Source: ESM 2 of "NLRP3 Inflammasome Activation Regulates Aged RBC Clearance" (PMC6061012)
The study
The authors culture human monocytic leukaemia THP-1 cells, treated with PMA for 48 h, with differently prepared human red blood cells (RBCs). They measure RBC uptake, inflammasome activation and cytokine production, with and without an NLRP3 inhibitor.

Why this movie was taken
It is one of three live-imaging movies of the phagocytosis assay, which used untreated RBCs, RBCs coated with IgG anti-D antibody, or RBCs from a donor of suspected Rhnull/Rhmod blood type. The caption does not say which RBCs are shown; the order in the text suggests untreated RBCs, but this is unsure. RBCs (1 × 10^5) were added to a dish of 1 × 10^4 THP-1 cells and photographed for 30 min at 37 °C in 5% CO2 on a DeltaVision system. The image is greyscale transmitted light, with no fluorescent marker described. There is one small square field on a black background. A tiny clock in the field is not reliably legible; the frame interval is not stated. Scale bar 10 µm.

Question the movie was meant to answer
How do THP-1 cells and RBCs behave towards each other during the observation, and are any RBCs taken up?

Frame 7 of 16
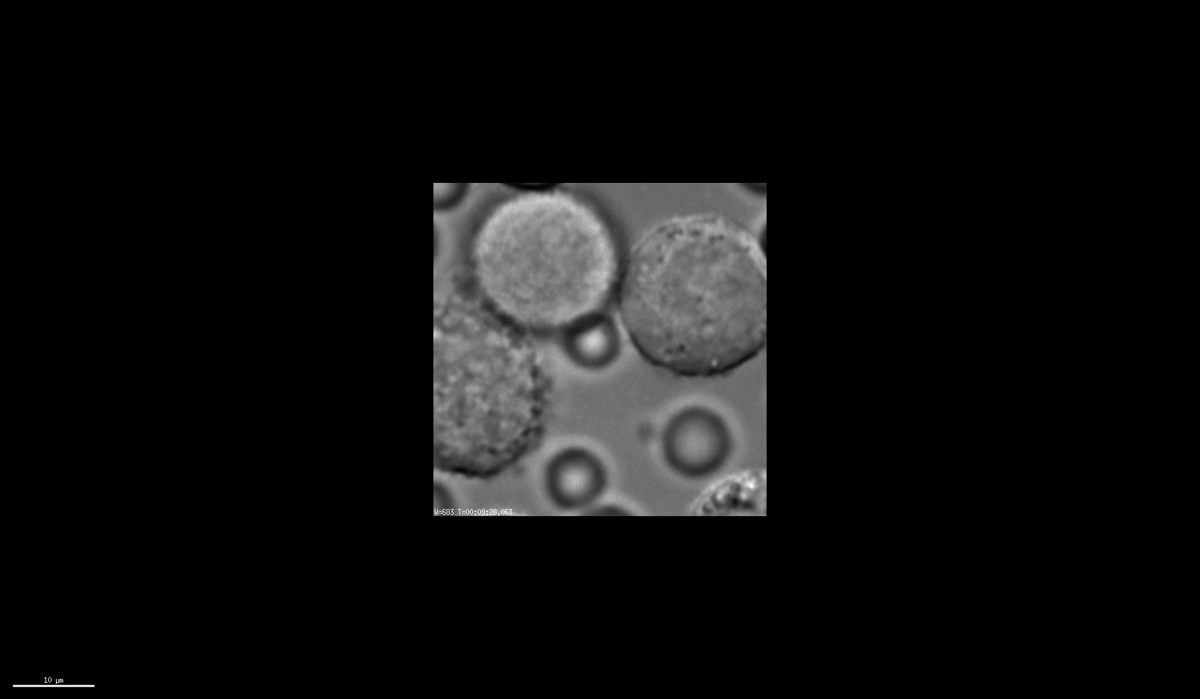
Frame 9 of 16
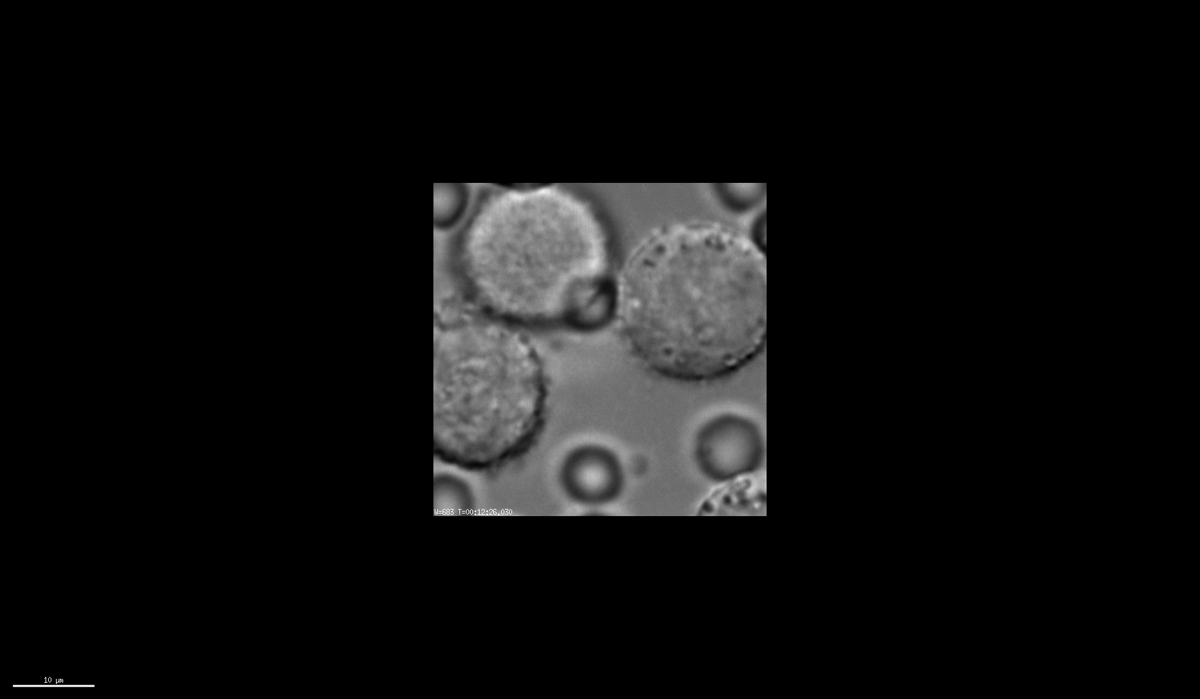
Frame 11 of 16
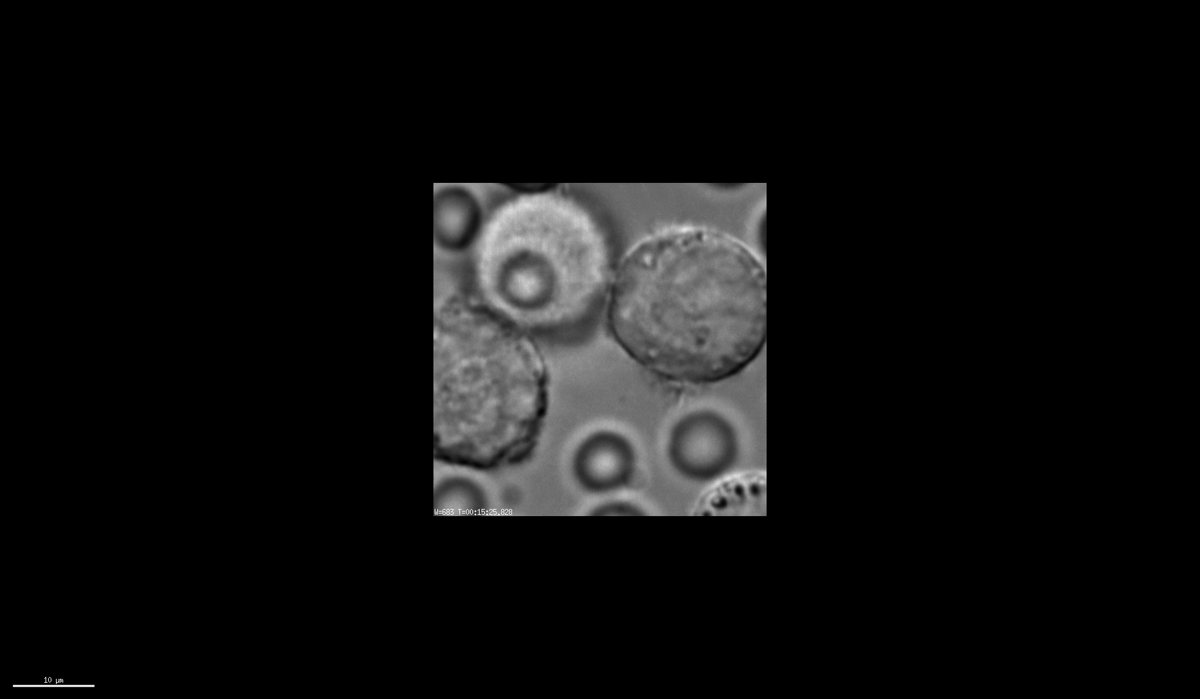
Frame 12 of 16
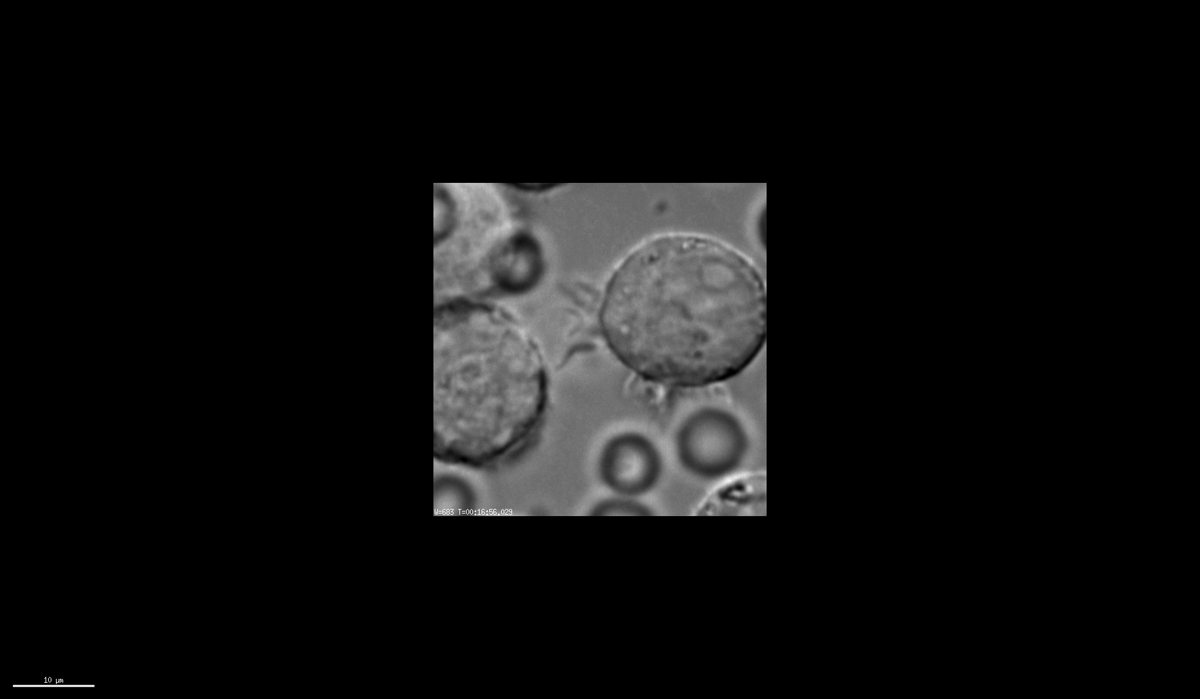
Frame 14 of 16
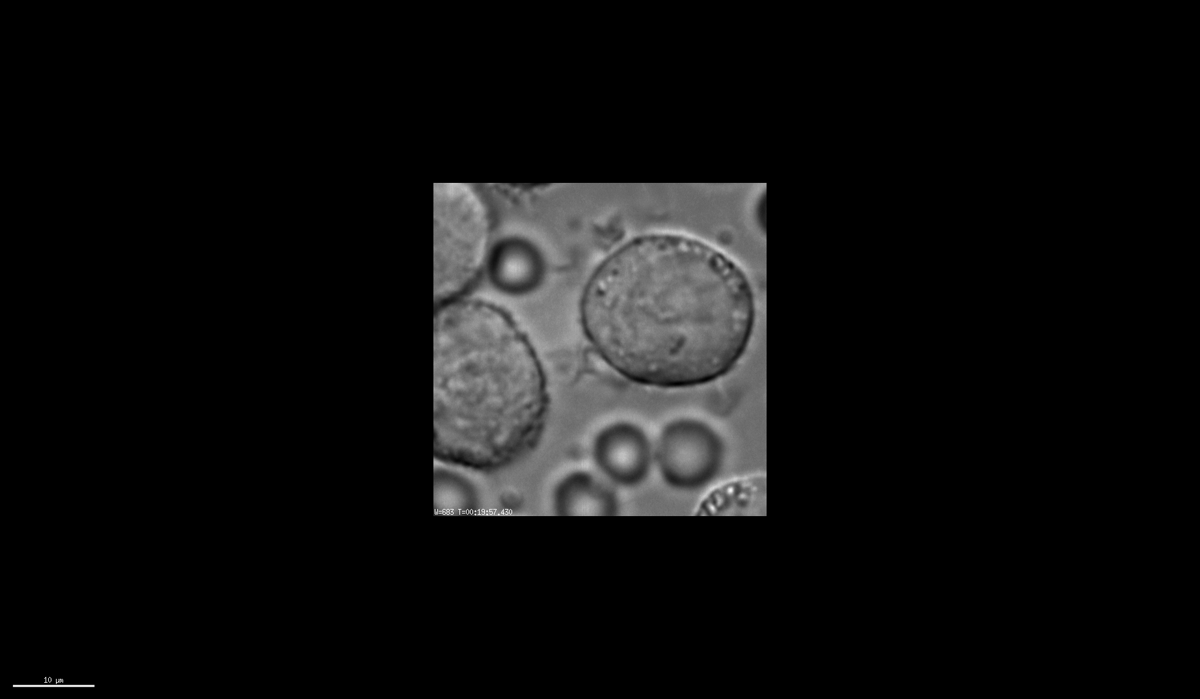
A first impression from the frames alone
A red cell passes wholly within a THP-1 outline, looks internalised, then is left behind. Seen: the red cell's rim is dented and slit where it meets the THP-1 margin (7-10), it lies round and complete inside the outline (11), protrudes from the trailing edge after the THP-1 cell moves away (12), and is clear and round later (13-16). Inference: it passed beneath or above the cell. Frame 11 alone could be scored as uptake, so endpoint counts from one focal plane could include such overlaps. Rapid release of a sunken target is a less likely alternative.

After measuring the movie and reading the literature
Red cell seemingly swallowed reappears intact minutes later
In one event in one movie, a red blood cell that lies completely inside the outline of an immune cell in a single frame is back outside and round within about three minutes, so it was probably overlapped by the immune cell and not eaten, although no depth images were taken to prove it.

First, what is missing: there is no depth information, so no test here can prove whether the red cell was ever inside the THP-1. What follows rests on one event in one of three movies.

The sequence is real. Frames are about 90 s apart. A red cell is 4.2 µm from the upper THP-1 in frame 6, touches it in frame 7, overlaps it in frames 9-10, lies wholly within its outline in frame 11, straddles the edge in frame 12 and is clear by frames 14-16. Full enclosure is seen in one frame and lasted less than 182 s. Ring radius is 2.94 µm inside and 2.81-2.88 µm afterwards, but a neighbour is similar, so identity rests on position: it reappears 2.5 µm from where it was.

The best clue is motion. Between frames 11 and 12 the THP-1 moved 10-13 µm by two measures, the red cell 2.5 µm, two other red cells 1.1 and 3.3 µm, and the lower-left THP-1 0.3 µm. The phagocyte left and the red cell stayed. A second red cell, outside the same THP-1 in frame 11, is overlapped by it in frame 12; its fate is out of view. Slit-like shading also occurs where red cells overlap each other in ESM 4. Overlap by a loosely held THP-1 is therefore the likeliest account, about 80%; under or over is undecided.

Some measurements go the other way. The red cell first moved 14.6 µm towards the THP-1, more than two neighbours (5.7 and 3.2 µm), ending with a 7 µm step. Its contrast is about 20% lower in frame 11. Lying beneath would need the THP-1 to be raised there. The 90 s gap allows a brief hold and release, and sudden release is known for squeezed antibody-coated beads (PMC8585483).

Neither other movie showed full enclosure and exit (0 of 2, ESM 3 only sampled); ESM 3 has partial overlaps that separate.

The paper reports one untreated red cell engulfed and two IgG-coated ones escaping. If this is the untreated movie, which I infer only by elimination, the event is the sole candidate here for the engulfment and later frames speak against it. If it is the IgG movie, the escape is already reported. Other fields were imaged. Fig. 2 rates come from washed, stained cells, so they are not shown to be wrong, though no outside-cell control is described; SFig. 1 could not be viewed. Other studies lyse outside cells or verify ingestion. The pitfall is known; only this example is new.

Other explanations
1. Unsealed pocket or attempted uptake, then withdrawal. For: directed approach, fold at the margin in frame 9. Against: no cup seen, shape normal at once. Cannot be separated from overlap without depth. About 11%.
2. Sealed uptake followed by rapid release. For: full enclosure; sudden target release exists for antibody-coated soft beads (PMC8585483). Against: sealing and release in under 182 s, no lasting deformation. About 6%.
3. A different red cell in frame 12. Against: it reappears 2.5 µm away, and the only other red cell near is tracked separately. The 90 s gap and similar ring sizes prevent full exclusion. About 2%.
4. Drift, splicing or projection artefact. Against: regular clock, lower-left cell still. Under 1%.

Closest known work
Nearest: PMC8585483 (opened): sudden release ('popping', about 24% of events) and failed uptake of soft IgG beads by macrophages. Same: a target engaged, then lost. Differs: strong squeezing, antibody coat, 3D imaging.
PMC6061012 (opened): source; reports escape of IgG-coated RBCs and engulfment of one untreated RBC.
PMC8191298 (opened): commentary on 3D time-lapse of opsonised RBC uptake by cups or sinking; no transient overlap in passages read.
PMC4973037 (opened): THP-1/RBC uptake counted after water lysis of outside RBCs; has the control not described here.
PMC4493812 (opened): lysis plus imaging flow cytometry to show ingestion and not binding; the same concern, without time-lapse.
PMC13681279 (opened): monocyte monolayer assay, counts 'phagocytosis or adherence'; no overlap control in passages read.
PMC12016456 (opened): assay protocol; no overlap warning in passages searched.
Left as new: only this one before/inside/after example; that outside cells must be told from ingested ones is known.

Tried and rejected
Different red cell: position continuity makes it unlikely; ring size alone does not discriminate, since a neighbour is similar. Stage drift: rejected. Unchanged focus as proof of lying beneath: dropped, because frame 11 contrast is about 20% lower and there is no calibration. 'Not carried, so never held': narrowed, since release could fall in the 90 s gap. ESM 3 full enclosure and exit: none in sampled frames; its interval reads as roughly 15 s from a blurred clock, not the 10 s first assumed. Round bodies inside one ESM 3 cell are present from frame 1 and cannot be traced. SFig. 1 not viewable.

